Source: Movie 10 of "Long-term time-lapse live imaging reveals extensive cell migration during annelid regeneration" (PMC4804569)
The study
The authors paralyse adults of the small transparent freshwater annelid Pristina leidyi with tetrodotoxin, amputate the anterior or posterior end, mount the worms in agarose and film them continuously during regeneration. They also follow individual cells in cut and uncut worms.

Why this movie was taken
It is a clip from the high-resolution recordings of worms whose head end was removed (anterior 4–7 segments). The caption once says "posterior regeneration", but the rest of it and the text indicate anterior regeneration. The worm lies in agarose under a coverslip sealed with halocarbon oil. Imaging is DIC transmitted light on a compound microscope, with no fluorescent label; colours are those of the live tissue. Single panel, anterior to the left, so the wound lies towards the left; whether it is in view is not stated. Stacks were taken every 2 min with planes 3 µm apart. The printed clock runs from 00:00 to 08:00, apparently hours:minutes; whether zero is the amputation is not stated. Scale bar 20 µm.

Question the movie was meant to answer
How do individual cells in the body near the wound behave over these hours after head amputation?

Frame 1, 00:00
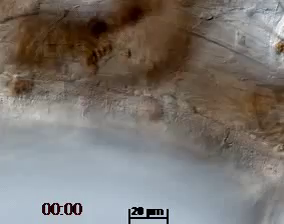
This is the flank of a small freshwater worm whose head has been cut off, filmed to learn what individual cells near the wound do over the next hours. In annelids like *Pristina*, a thin cuticle and epidermis cover circular and longitudinal muscle. Inside lies a fluid-filled coelom, partitioned by septa, that surrounds the gut and contains free coelomocytes. Other work shows that *Pristina* regrows a head from a blastema of dividing cells, and migrating cells have been proposed as one source of it. Fixed samples cannot tell a cell that travels from one that sits and divides. Tetrodotoxin blocks voltage-gated sodium channels, quieting nerve-driven movement so that single cells can be followed.

Here the body wall runs along the worm's edge as a granular, pale layer bordering the clear surroundings. The brown masses beneath are probably gut wall with its pigmented chloragogen tissue, whose dark granules show in places. Toward the posterior, the paler region crossed by fine lines is probably coelom with muscle fibres or septal strands. No open cut surface is recognisable, so this may be intact tissue behind the wound. Rounded bodies near the body wall could be cells, but one frame cannot show whether any is migrating, and none is clearly dividing.

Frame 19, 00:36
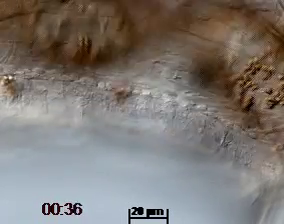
Two pigmented cells against the inner body wall appear to be travelling toward the anterior, the wound side, while texture in the wall stays in place. The one nearer the wound advances about 7 µm, fastest at the start. The more posterior one, first a blurred rounded body, covers about 18 µm, with a setback of about 6 µm between 00:19 and 00:23. It looks compact and round at 00:12 and 00:18, then irregular by 00:29 to 00:36. Slow progress along the wall with changing shape suggests crawling, probably by coelomocyte-like cells, although focus shifts make the second cell's continuity less certain. Neither cell visibly divides.

The gut keeps bulging and retracting, carrying its clustered dark granules, probably chloragogen, back and forth. Gut muscle therefore probably contracts without sodium-channel-dependent nerve drive. This movement stirs the coelom and may have caused the setback, so passive pushing remains an alternative, but it reverses repeatedly whereas the cells show net anterior displacement.

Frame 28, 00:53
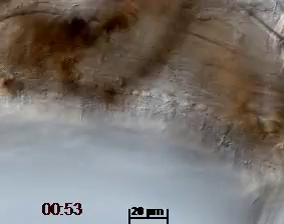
The more posterior pigmented cell keeps working its way toward the wound, but it slows as it spreads. It covers about 5 µm between 00:36 and 00:42 and only 1–2 µm more by 00:51, changing from a compact, dark patch to a broader, paler one against the body wall. Such flattening would fit a crawling cell gaining adhesion to the wall, although defocus could exaggerate it. The cell nearer the wound has essentially paused, so the two cells advance independently and in bouts, without visible division.

From about 00:43 the more anterior gut bulge swells posteriorly, while the crawling cell drifts slightly the other way and the row of pale bodies lining the wall stays put. This weakens the passive-pushing explanation. By 00:53 gut tissue has closed in on the wall at this spot; the dark patch there may be the cell, overlying gut pigment or both. Farther posterior, the granule-bearing gut surface also shifts and blurs, consistent with continuing gut contractions.

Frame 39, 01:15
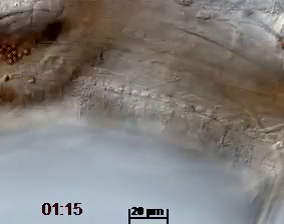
The two pigmented cells are now resting against the body wall while the gut moves past them. At 00:58 the gut surface withdraws enough to show the more posterior cell as a separate reddish body just outside the row of pale wall bodies, so at least part of the 00:53 dark patch was the cell. It gains no clear ground toward the wound through 01:07, then fades to a faint patch by 01:15. It may be spreading thin or moving out of the focal plane. The cell nearer the wound also stays put, and by 01:15 gut tissue obscures it.

The anterior gut bulge changes little overall until about 01:07, then retracts toward the wound, mostly between 01:11 and 01:15, carrying its probable chloragogen granules about 30 µm. The more posterior cell is not swept along, which suggests attachment to the wall and weakens passive pushing. The posterior gut withdraws too, exposing fine strands, probably muscle fibres. Neither cell visibly divides.

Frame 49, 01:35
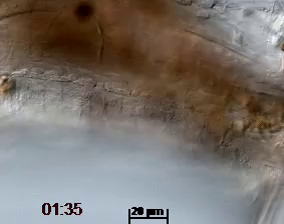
The gut makes another wave of contraction while the pigmented cells near the wall largely hold their places. The anterior bulge surges roughly 35 µm posteriorly by 01:19, carrying its probable chloragogen clusters, and partly withdraws by 01:21. By 01:25 brown gut tissue, mostly defocused, spans much of the coelom. It then shifts against the more posterior wall, opening clear coelom on its other side by 01:31.

As the gut clears the anterior wall, a compact, granular pigmented cell stands out beside the row of pale bodies. It is probably the cell nearer the wound that was hidden at 01:15, and it hardly moves through 01:35. The other cell is at best a faint reddish patch in its old position, perhaps flattened or out of focus. Their persistence through this gut movement strengthens the case for attachment.

A blurred, dark round body appears deep in the posterior coelom at 01:23, shifts about 25 µm toward the wound within four minutes, moves back off the wall and is gone by 01:35. It comes and goes with the gut and travels several times faster than the pigmented crawler did, so it is probably gut pigment or a loose cell carried by gut motion rather than a third crawler. No division is visible.

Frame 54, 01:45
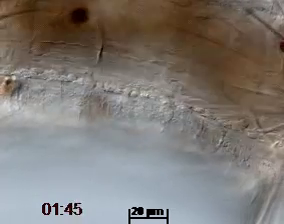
The gut finishes its contraction wave and draws back from the body wall, while the pigmented cells in the wall stay put. The granule-bearing gut against the posterior wall leaves abruptly between 01:35 and 01:37, and brown tissue fills much of the coelom that had opened opposite. A slower retreat from about 01:41 to 01:45 then exposes the row of pale wall bodies and fine parallel strands, probably longitudinal muscle.

The compact cell nearest the wound keeps its position, though its outline and dark granules vary. The more posterior cell is probably the reddish patch just outside the pale row, which makes no clear headway. Its persistence as the gut leaves suggests that it lies within or tightly against the wall and is paused. Much of the darkening of the posterior wall lifts as the gut departs, so that darkening came from the gut and not from cells in the wall.

A dark round body deeper inside shifts several micrometres and partly returns, so gut motion could be carrying it. No division is visible.

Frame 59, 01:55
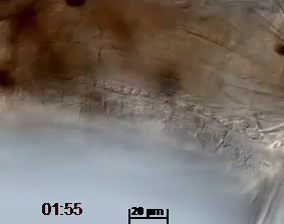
The gut starts another contraction, this time pressing back toward the anterior body wall. Little changes until 01:49. By 01:51 brown gut tissue has spread over the wall nearest the wound, veiling the pale bodies there, and by 01:55 it brings dense, blurred pigment masses, probably chloragogen.

The compact cell nearest the wound barely shifts through 01:53, although its outline and granules vary, and is then lost behind this tissue. The dark round body deeper inside wanders several micrometres toward the wound and partly back, while ending farther from the wall, which fits being carried by the gut.

The reddish patch outside the pale row keeps its place; its darkening probably comes from gut behind it. Fine striations cross it, as expected of a defocused cell seen through overlying wall muscle and epidermis. It is therefore still probably the paused crawler, although resident pigment in the wall cannot be excluded.

At 01:55 a blurred dark body stands out just inside the pale row, farther posterior. It may be an arriving cell or gut pigment; one sighting cannot tell. No division is visible.

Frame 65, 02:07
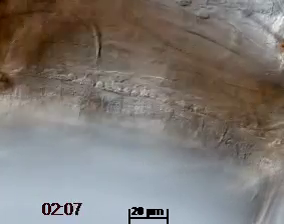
The gut is sending its bulk posteriorly along the body wall in another contraction, with an abrupt step between 01:59 and 02:01. Brown tissue draws away from the posterior coelom on the side opposite the wall, opening clear fluid there, while orange-brown pigment, probably chloragogen, reaches the posterior wall by 02:07.

The blurred dark body just inside the pale row grows denser by 01:59, loses definition, then a similar patch appears farther posterior at 02:05 and is gone by 02:07. It tracks the gut rather than heading for the wound, so gut pigment is now likelier than an arriving cell.

As the gut thins over the anterior wall, a compact pigmented body stands out against it, nearest the wound. This may be the previously veiled cell, and it barely moves. The reddish patch keeps its place while the gut sweeps past, which fits a pigmented cell held at the wall but lying out of focus; wall pigment remains possible. A curved strand, possibly septal or a chaeta, also sharpens as the gut shifts. No cell clearly migrates or divides.

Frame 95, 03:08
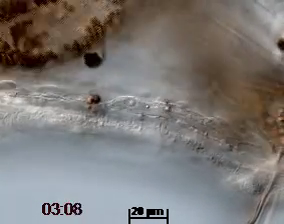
The gut draws back from the body wall and then bulges posteriorly again, while a pigmented cell holds its place in the wall and a pale cell begins to advance behind it. Between 02:17 and 02:28 gut tissue clears much of the coelom. Granule-laden gut, probably chloragogen-covered, then presses posteriorly and nearer the wall by 02:48. A dark round body, about 9 µm across, travels roughly 40 µm posteriorly and wallward from 02:28 to 02:58, slowing, then slips back slightly. It stays close to the gut surface, so gut motion probably carries it; a coelomocyte or a loose chloragogen cell would fit.

The reddish patch sharpens in place into a compact, lobed body by 02:48, with a dark part and a paler granular part, shifting only a couple of micrometres. It is a discrete cell or cell pair near the inner wall, probably the earlier crawler at rest. The cell nearest the wound slips to the wound-side limit of view by 02:15 and is then gone, so it may have moved on.

From about 02:58 a pale, flat cell extends along the coelomic face farther posterior. Its front gains about 18 µm in ten minutes and almost reaches the pigmented body by 03:08, when a round, probably nuclear profile shows in its domed middle. The gut is not moving that way, so this looks like active spreading and crawling. No division is visible.

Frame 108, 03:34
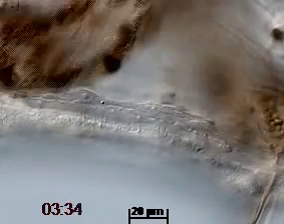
A pale, unpigmented cell is now crawling along the inner body wall toward the wound, the clearest migration so far. Its lens-shaped body, with a round, probably nuclear profile inside, advances about 24 µm in 26 min, roughly 0.9 µm/min. A small refractile granule keeps pace behind its centre. The epidermal texture and the chaeta hold still, and the nearby gut margin moves posteriorly, so neither wall drift nor gut drag explains the advance. Active crawling over the wall muscle or peritoneum is likely.

The reddish pigmented cell rounds up as the pale cell's front closes on it, creeps about 4 µm the same way by 03:20, then leaves its place. It speeds up, covering roughly 7, 15 and 11 µm in successive two-minute steps after 03:22, rises off the wall to the coelomic side, and by 03:28 lies partly under the gut nearest the wound. At 03:26 it shows the same dark part and paler granular part as before, which supports its identity. Such a burst, several times faster than the crawler, suggests detachment and transport by fluid or gut; whether the crawler dislodged it is a guess.

The dark round body stays at the gut surface and shifts posteriorly with it. No division is visible.

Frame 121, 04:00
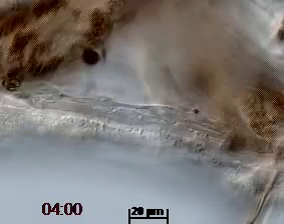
The pale cell keeps crawling along the inner body wall toward the wound. The refractile granule at its trailing edge advances about 21 µm in 26 min, roughly 0.8 µm/min, close to the earlier pace. From 03:38 to 03:52 the cell moves on steadily while the gut margin barely shifts, which strengthens active crawling over gut drag. It slows as the gut bulges posteriorly around 03:54, when the wall itself shifts about 1 µm the same way, and jumps ahead as the gut retracts by 04:00, so gut-driven flexing of the wall may modulate its steps. The granule's stable trailing position suggests that it lies in or sticks to the rear of the cell. The cell's domed profile becomes lower and fainter, through flattening or loss of focus.

A second pale cell follows on the same surface. Its low outline and round, probably nuclear profile advance about 10 µm from 03:42 to 04:00, somewhat slower than the first. A small granular body on the coelomic side of the wall hardly moves before fading, so fluid is not sweeping everything forward. The detached pigmented body now rests beside the wall nearest the wound. The dark round body still follows the gut. No division is visible.

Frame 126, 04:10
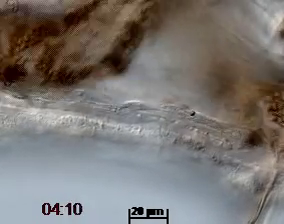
The second pale cell keeps crawling toward the wound along the inner body wall. Its low, domed profile advances about 13 µm in 10 min, roughly 1.3 µm/min and somewhat faster than the first cell. Over the same period the anterior gut margin and its dark round body shift about 15 µm the opposite way, while the epidermal texture and chaeta hold still. Gut drag or wall drift therefore cannot easily explain the advance; traction on the wall muscle or peritoneum is likelier. The first cell's granule is probably the dark speck still moving ahead of it at 04:08, then hard to distinguish near the overlying gut.

Farther posterior, another bright-edged bulge at the wall's coelomic surface gains about 8 µm toward the wound from 04:04 to 04:10, probably a third cell on the same path. A dark granule nearby stays essentially in place, so movement is selective. The posterior pigment patch withdraws with the gut. No division is visible.

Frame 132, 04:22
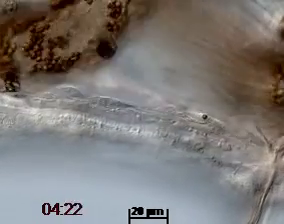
Two pale cells now crawl one behind the other along the coelomic face of the body wall toward the wound. The rear cell advances about 14 µm in 12 min, roughly 1.2 µm/min, while the cell ahead covers about 8 µm. Each rises into a clear dome by 04:22, and a rounded, probably nuclear profile shows in the one ahead. Better focus may explain part of this change in shape.

The anterior gut also retracts toward the wound after 04:18, when the cell ahead makes about half of its gain, so wall flexing might add to that step. However, the rear cell already gains ground between 04:14 and 04:18, when the gut margin barely shifts. The dark granule farther posterior moves about 6 µm away from the wound, mostly by 04:14, then stays put. Independent crawling therefore fits better than bulk flow.

The posterior gut withdraws, exposing strands at the chaeta's base, probably chaetal muscles. No division is visible.

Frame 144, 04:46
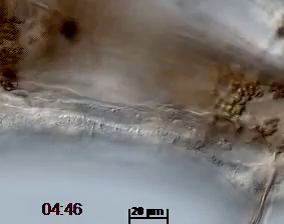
Both pale cells keep crawling toward the wound in file along the coelomic face of the body wall. The leading dome advances about 8 µm by 04:38, then flattens as it nears the wound-side pigmented body and is hard to follow. The rear cell covers about 16 µm by 04:46, roughly 0.7 µm/min, and closes on the place the leader has left. To 04:30 the anterior gut and its dark round body barely shift, so this part again fits active crawling. By 04:46 the rear cell is a long, low slope, through flattening or a change of focus.

From 04:30 the gut also shifts toward the wound, carrying the dark body about 20 µm and bringing clustered, probable chloragogen granules forward against the posterior wall. Gut movement could therefore assist the later advance. However, the small dark granule at the wall moves about 5 µm the opposite way before fading, which argues against a common current. No division is visible.

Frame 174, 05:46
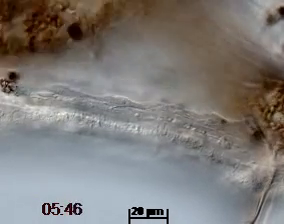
More pale cells take the same route along the coelomic face of the body wall while the gut sweeps past. From 04:50 to 05:00 a new dome advances about 9 µm toward the wound, roughly 1 µm/min. Near its place a thin flap then rises into the coelom between 05:08 and 05:20, its base creeping several micrometres forward before it fades. It could be the cell's rear lifting off the wall or a strand of lining, so this cell's fate is unclear. From about 05:20 a further cell, low and bright-edged, follows behind and covers more than 20 µm by 05:46, close to the earlier pace. A granule in the wall beneath stays fixed, so the cells move over the wall and not with it.

The gut spreads over the coelom by 05:06, then retracts from about 05:26. The dark round body swings back and forth by more than 10 µm and ends near where it began, as expected of something carried by the gut. The small dark granule at the coelomic surface drifts only about 3 µm posteriorly.

The pigmented body nearest the wound stays beside the wall as the gut lifts away. It keeps the dark part and paler granular part it had when it arrived, so this two-part look is no sign of division.

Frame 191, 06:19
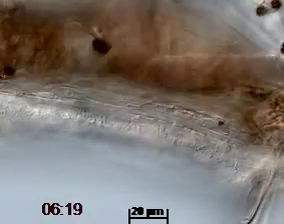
The same pale, dome-shaped cell keeps crawling toward the wound along the coelomic face of the body wall. It gains about 17 µm from 05:46 to 06:08, roughly 0.8 µm/min, close to the earlier crawlers. A refractile granule in the wall beneath it stays fixed and the gut's dark body shifts little, so the cell probably generates its own traction. It keeps a low, extended front and a steeper rear. The focus then shifts to the wall fibres, but the round, probably nuclear profile can still be followed and moves on by about 13 µm to 06:19, without slowing. The dome behind it makes no clear progress before fading, so cells move independently.

A dark body near the chaetal base shifts several micrometres toward the wound by 05:58, then stalls; nearby gut movement could explain this.

After 06:08 the gut moves posteriorly, opposite to the cell's travel, and by 06:19 brown tissue spans the coelom. The dark body now looks angular and a thin strand lies near it. No division is visible.

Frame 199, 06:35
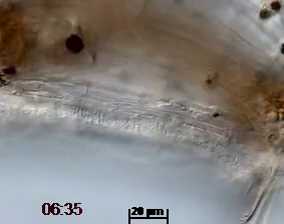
The pale crawler continues toward the wound while the gut runs through a quick contraction cycle beside it. Its lens-shaped body and probable nucleus advance about 14 µm by 06:35, again near 0.9 µm/min, and its front comes close to the pigmented body nearest the wound. The gut leaves the body wall by 06:21, presses back by 06:25 and then withdraws, so the cell holds its course through movements in both directions.

The gut's dark body goes about 14 µm toward the wound, mostly in one step between 06:29 and 06:33 as the gut retracts. It is packed with granules, as a chloragogen cell or coelomocyte would be. The curved strand beside it keeps its place during this step, so that strand does not seem to tether it and may be a chaeta or part of the wall.

A small granular body appears against the posterior wall at 06:25. What is probably the same body lies progressively deeper in the coelom from 06:29, jumping about 14 µm toward the wound by 06:33. Such jerky travel suits a loose coelomocyte pushed by fluid better than a crawler. The wall granule nearby shifts about 5 µm, mostly inward, after 06:29, perhaps as the wall lining flexes. No division is visible.

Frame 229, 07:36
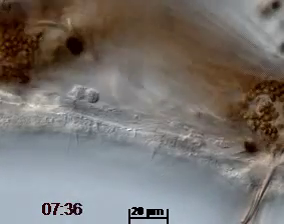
A pale cell on the coelomic face of the body wall stops crawling, rounds up and divides, the first division in this movie. It advances nearly 30 µm toward the wound from 06:35 to 07:05, about 1 µm/min with a pause around 06:51 to 06:57, carrying a round, probably nuclear profile behind its crest. From 07:07 it halts. Gut tissue dims it only briefly at 07:15. It then pulls in its long rear and front between 07:17 and 07:23 and stands as a refractile sphere about 10 µm across. It stays round until 07:34, and by 07:36 two touching bodies about 8 µm across lie in its place. Two such spheres together hold about the volume of the one before.

Mitotic rounding, with loosened adhesion and a stiffened cortex, then cytokinesis explains this well, so migration and proliferation are not exclusive fates. The split occurs within one plane of focus, which argues against a neighbour coming into view. Chromosomes are not resolved.

The gut's dark body swings nearly 20 µm toward the wound at 07:15 and returns by 07:25. The coelomic-face granule holds its place until then and afterwards moves about 8 µm toward the wound. The pigmented body nearest the wound drifts about 8 µm the opposite way after 07:00, so it is not firmly anchored.

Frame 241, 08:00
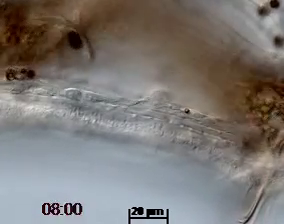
The two daughter cells settle back onto the wall and spread as separate cells. They become smooth, equal spheres about 8 µm across, with a clear cleft by 07:40, then flatten into adjoining domes by 07:44–07:48. By 08:00 the one nearer the wound is a low lens with a rounded, probably nuclear profile inside, and the other is a longer, fainter slope. Daughter cells typically regain adhesion and respread after cytokinesis, whereas a dying, blebbing cell would not be expected to, so this further supports division. The focus shift after 07:40 may exaggerate the flattening, and chromosomes were not resolved. Neither cell has clearly resumed travelling.

Farther posterior, the small dark granule on the coelomic face moves about 5 µm toward the wound after 07:44, perhaps carried by a flattened crawler; a pale dome ahead of it makes no clear progress. The pigmented body nearest the wound, again visible from 07:44, stays put. The gut's dark body narrows beside a curved strand that keeps its place, so the body is probably turning or deforming against the gut.

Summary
The body wall of this decapitated worm acts as a track along which single cells travel toward the wound, while the gut contracts beside it. Between 00:00 and about 00:51, two pigmented cells near the wall moved anteriorly and then paused. One of them probably stayed at the wall until about 03:20, rounded up as a pale crawler closed on it, and was then carried quickly to the wound side. From about 02:58 to 07:05, at least six pale, lens-shaped cells crawled one after another along the coelomic face of the wall at about 0.7–1.3 µm/min. All went toward the wound. They probably pulled on the peritoneum or wall muscle, since epidermal texture and granules in the wall stayed in place and the gut often moved the opposite way. The last of them halted at 07:07, rounded into a sphere by 07:23 and split in two between 07:34 and 07:36; the daughters respread on the wall by 08:00. Gut contractions continued throughout, probably driven by muscle without sodium-channel-dependent nerve activity, and carried pigment masses back and forth.

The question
The movie answers it for this stretch of wall. Pale cells migrate toward the wound, one behind another; the frames from 03:08 to 04:46, 05:20 to 06:35 and 06:35 to 07:05 are strongest. Other bodies behave differently: pigmented cells rest for hours and then shift, sometimes in fast bursts, and gut-associated bodies swing to and fro. Movement is therefore selective and fits crawling better than bulk flow. One migrating cell stops and divides (07:07–07:36). Chromosomes are not resolved, but the rounding, the split within one focal plane, the matching volumes and the respreading leave little doubt, and the authors' caption to an enlarged clip also calls it mitosis. The movie does not show the cells' origin, arrival in a blastema or final fate. Nor does it show that amputation triggers the behaviour: no uncut worm is in view, and the authors' traces of one uncut worm also contain moving cells of the same sliding type, though with fewer and shorter tracks than in one head-amputated worm. Cell migration to wounds is common in other annelids (PMC8392629).

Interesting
1. Crawlers use the same coelomic face in succession, passing the same point roughly every half hour to hour (03:08–06:47). The lining could provide an adhesive or aligned guide, or the cells could follow one another. I am confident of the shared route, but not of its cause. Labelling matrix and muscle, disrupting integrins, or ablating a leading cell would test this.

2. A crawler can halt, round up, divide and respread within an hour (07:07–08:00). Migrating cells could thus multiply before reaching the wound. I am confident of this one division, but not of how common it is. A live histone and membrane reporter, or EdU and phospho-histone H3 staining after tracking, would test it.

3. Advances sometimes coincide with gut retraction, as at 04:00 and 04:18–04:22, although cells also advance when the gut is still or moves the other way. Wall flexing might modulate traction, or shift the cells passively. My confidence is low. Correlating cell speed with wall strain, then relaxing gut muscle with a drug that spares crawling, would separate these.

